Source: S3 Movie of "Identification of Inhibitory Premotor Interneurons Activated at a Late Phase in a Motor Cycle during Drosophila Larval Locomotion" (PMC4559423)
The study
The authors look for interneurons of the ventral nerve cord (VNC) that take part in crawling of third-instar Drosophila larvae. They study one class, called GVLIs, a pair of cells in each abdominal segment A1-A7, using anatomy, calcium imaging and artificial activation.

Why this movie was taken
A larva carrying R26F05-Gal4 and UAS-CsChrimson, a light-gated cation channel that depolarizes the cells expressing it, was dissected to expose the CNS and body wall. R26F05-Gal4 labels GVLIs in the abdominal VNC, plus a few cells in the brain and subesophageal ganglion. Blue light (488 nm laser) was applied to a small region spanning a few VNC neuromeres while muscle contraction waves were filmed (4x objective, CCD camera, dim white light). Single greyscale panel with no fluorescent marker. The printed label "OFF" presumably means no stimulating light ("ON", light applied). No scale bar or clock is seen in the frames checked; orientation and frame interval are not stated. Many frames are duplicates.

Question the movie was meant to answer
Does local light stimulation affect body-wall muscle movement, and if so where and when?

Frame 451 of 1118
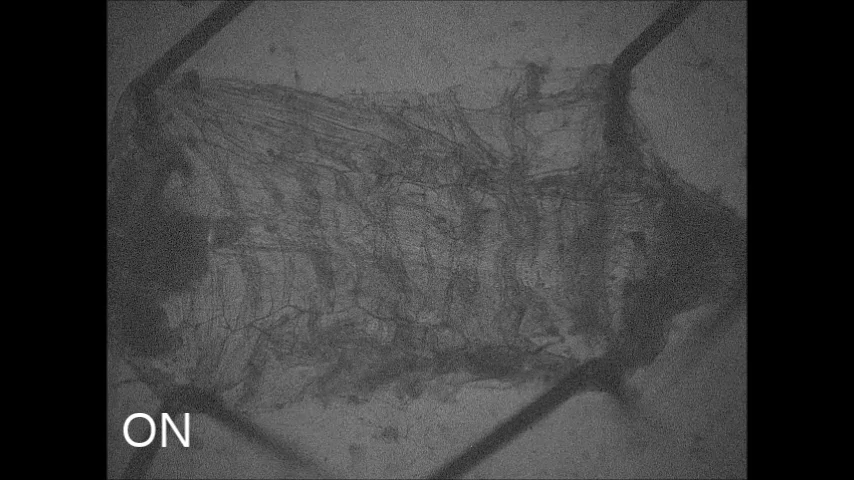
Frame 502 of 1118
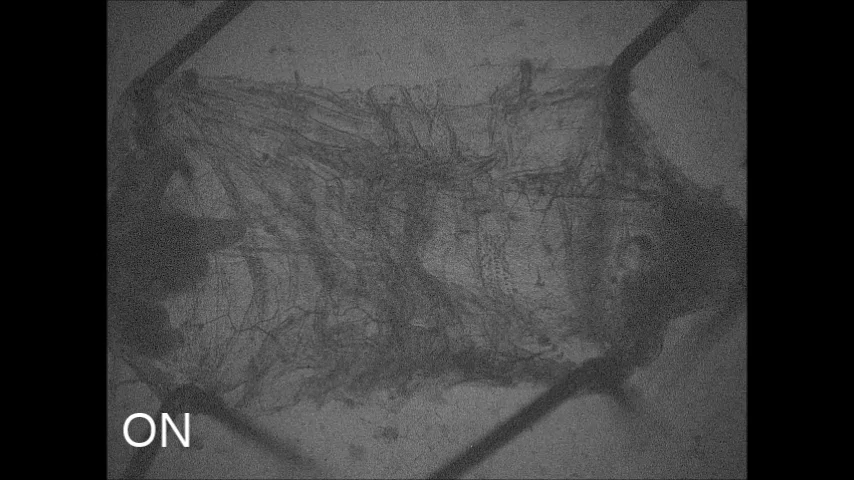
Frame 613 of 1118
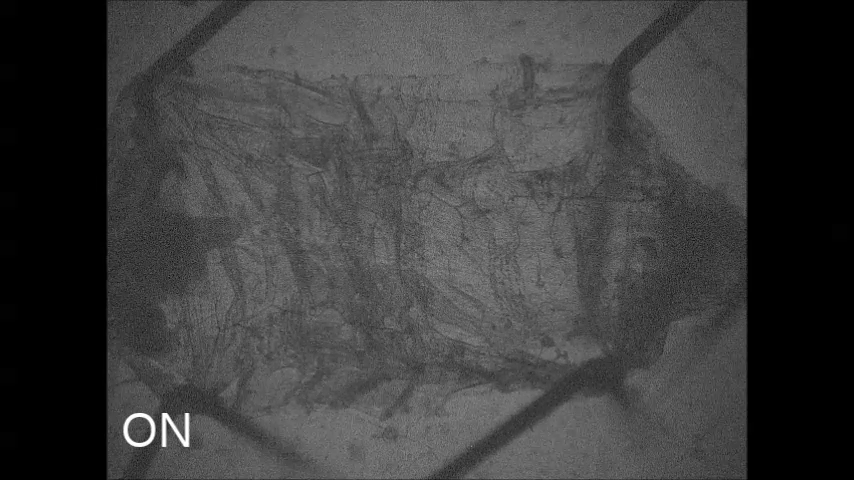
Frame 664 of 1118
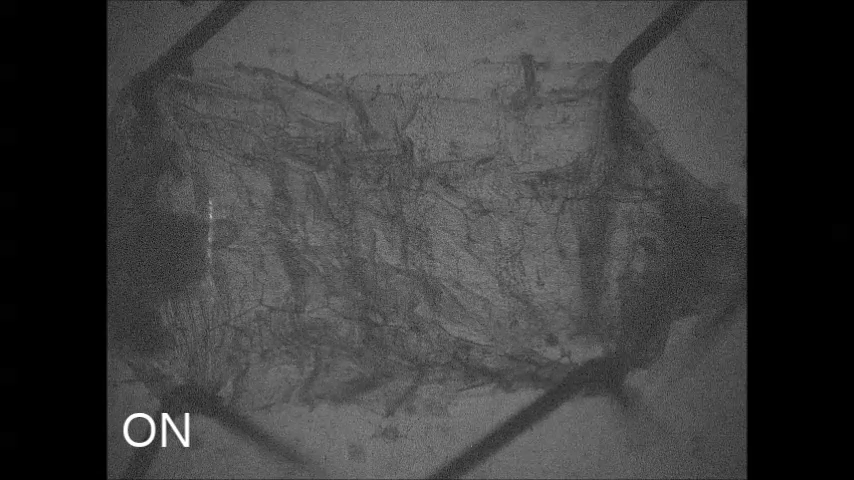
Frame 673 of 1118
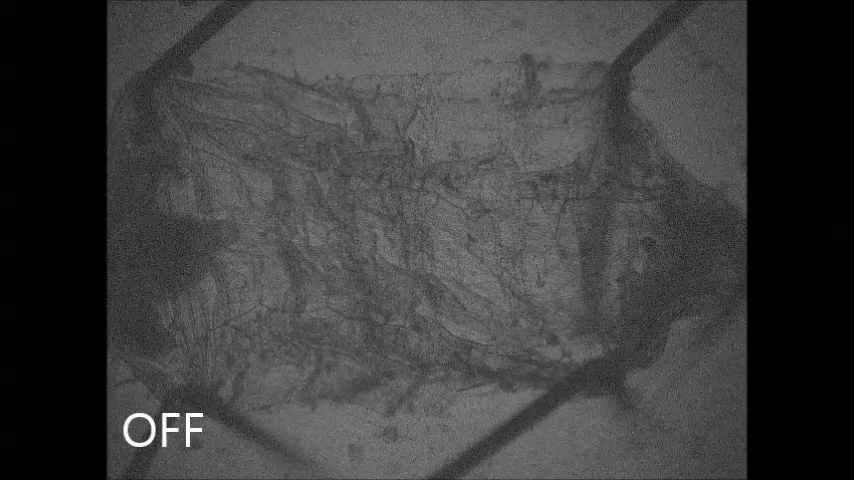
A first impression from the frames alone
Contracted zone loosens in steps with single flashes and partly shortens again between them. Seen in the notes' tracking: head-side bands and tail-side belts move apart at the flashes near 540 and 572, with partial re-shortening after the first. The sheets agree in showing separate dark bands and pale gaps by 606. Opposite movement on the two sides excludes stage shift. Inference: excitation persists and is repeatedly but incompletely cut, so brief inhibition may wear down a standing contraction. Only two clear steps support this.

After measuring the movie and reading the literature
Stalled muscle wave slips after some light flashes
In one dissected fly larva, the contracted zone of a stalled crawling wave began to lengthen within five frames of four of nine brief light flashes on the nerve cord, and tightened partly again after three of them, but strict timing tests on the whole flash train are not significant and some lengthening came without a flash.

When a crawling wave is stopped by lighting a strip of the nerve cord, does the stopped contraction simply hold? The first reader said it loosens in steps with flashes and partly tightens between them. The movement is there. Its link to the flashes is less certain: randomised flashes and controls do not exist for this movie, and locking over the whole train is not significant (circular shift p 0.20).

The light marked ON is a train of nine short scans about 30.6 frames apart. After flashes 537 and 568, head-side bands move headwards and tail-side bands tailwards while a pin stays nearly still. The zone gains about 8 px after 537, loses about half by 569, then gains about 14 px from 571 to 601. Counting all flashes, lengthening begins within five frames of four of nine (476, 507, 537, 568), with re-shortening after the first three of these. The slip after 507 depends on which tissue blocks are compared; the other three do not. Stretch is concentrated at the dark zone, as expected if it relaxes and its neighbours recoil. Codec keyframes do not account for the steps.

The evidence against is substantial. Flashes 599, 629 and 660 give no step that follows them; the movement near 660 starts at or before its flash; another step runs from 681 to 705 without light. Of all eleven acceleration peaks only five fall just after a flash (p 0.08), although five of the six strongest do (p 0.003). The comparison with light-free periods, p about 0.003, used flashes chosen after looking. In a second larva, S2, flashed every 33 frames, lengthening accelerates four frames after three of nine flashes, with net steps of 1-2 px.

I therefore put flash-driven transient relaxation with re-tightening at about 55%, and a chance alignment of spontaneous fluctuation at about 30%. Movement is what was seen; cause, responsible cells, inhibition and persisting drive are untested, and rebound could also re-tighten the zone. That repeated flashes wear the contraction down is not supported, since it also relaxes without them.

The source paper reports arrest in 8 of 11 larvae against 0 of 10 controls. Fig 5, with stills one second apart, cannot show slips within a second; Figs 4 and 8 and S1 and S3 Figs do not show local light. Nearest is Inada 2011: brief or focal silencing of motor neurons relaxes segments, and the wave resumes at the halted place. What remains is incomplete slipping of a standing contraction in one larva, faintly in another. Random flash timing in driver larvae and CsChrimson-only controls would decide it.

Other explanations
1. Intrinsic fluctuation of the arrested motor drive that falls in step with the flashes by chance (about 30%). For: peaks of lengthening rate at 511, 547, 587, 661, 699 are about 36-40 frames apart (or twice that) and outlast the light; spectral peak 35 frames, not 30.6; whole-train locking not significant. Against: the strongest onsets fall 0-6 frames after flashes (5 of 6), and S2 has a 4-frame lag at a different period.
2. Post-inhibitory rebound, rather than persisting drive, makes the re-tightening (about 30% as source of the re-shortening; compatible with the main explanation). For: whole-body contraction after NpHR inhibition ends. Nothing here separates them.
3. Flanking segments contract actively and pull the zone open (about 10%). For: same displacement; force not seen. Against: head side moves mostly as a block and stretching is focal.
4. Direct effect of 488 nm light without CsChrimson (about 5%). Against: 0/10 effector controls arrested, but small steps were not scored.
5. Stage shift, codec refresh or duplicated frames (<2%). Against: opposite motion, still pin, onsets away from keyframes, gradual velocities.

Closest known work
Nearest: PMC3247229 (Inada 2011; opened). Focal NpHR inhibition of motor neurons in dissected larvae relaxes the target segment and halts the wave, which restarts at the same place when light ends; 0.8-s pulses given twice in one wave each relax the body and the wave then resumes. Same: brief inhibition, relaxation, re-contraction at the halted place. Differs: motor neurons silenced directly, full relaxation and restart. Left as new: incomplete slips of a standing contraction after some flashes of a train through an interneuron driver.
PMC8134441 (Canon 2021; opened): Canon or A31k activation relaxes body-wall muscles; it cites GVLI activation as eliciting muscular relaxation. No flash-by-flash length in the passages read.
PMC4559423 (source; opened): arrest only.
PMC7721879 (segmental OLED stimulation; abstract only): segment-restricted light on sensory neurons.

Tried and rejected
Speed amplitude at the flash period in sliding windows: uninformative, OFF as high as ON. All-nine test against OFF trains gave p about 0.006 (main and S2), but in the main movie is carried by flashes 3-6, and within-ON tests are weaker: circular shift p 0.20 and 0.07, jitter p 0.07 and 0.03. Main flashes 3-6 against OFF p 0.003; S2 flashes 4-7 p 0.02, last three 0.19. Block choice varied 12 ways: flash 507 is not robust. Keyframe artefact tested and rejected. First dense-flow attempt gave no output, replaced in a check. Tracking inside the dark zone unreliable (correlation down to 0.5) and not used. Four searches found no paper on stepwise slips under flash trains; weak evidence.

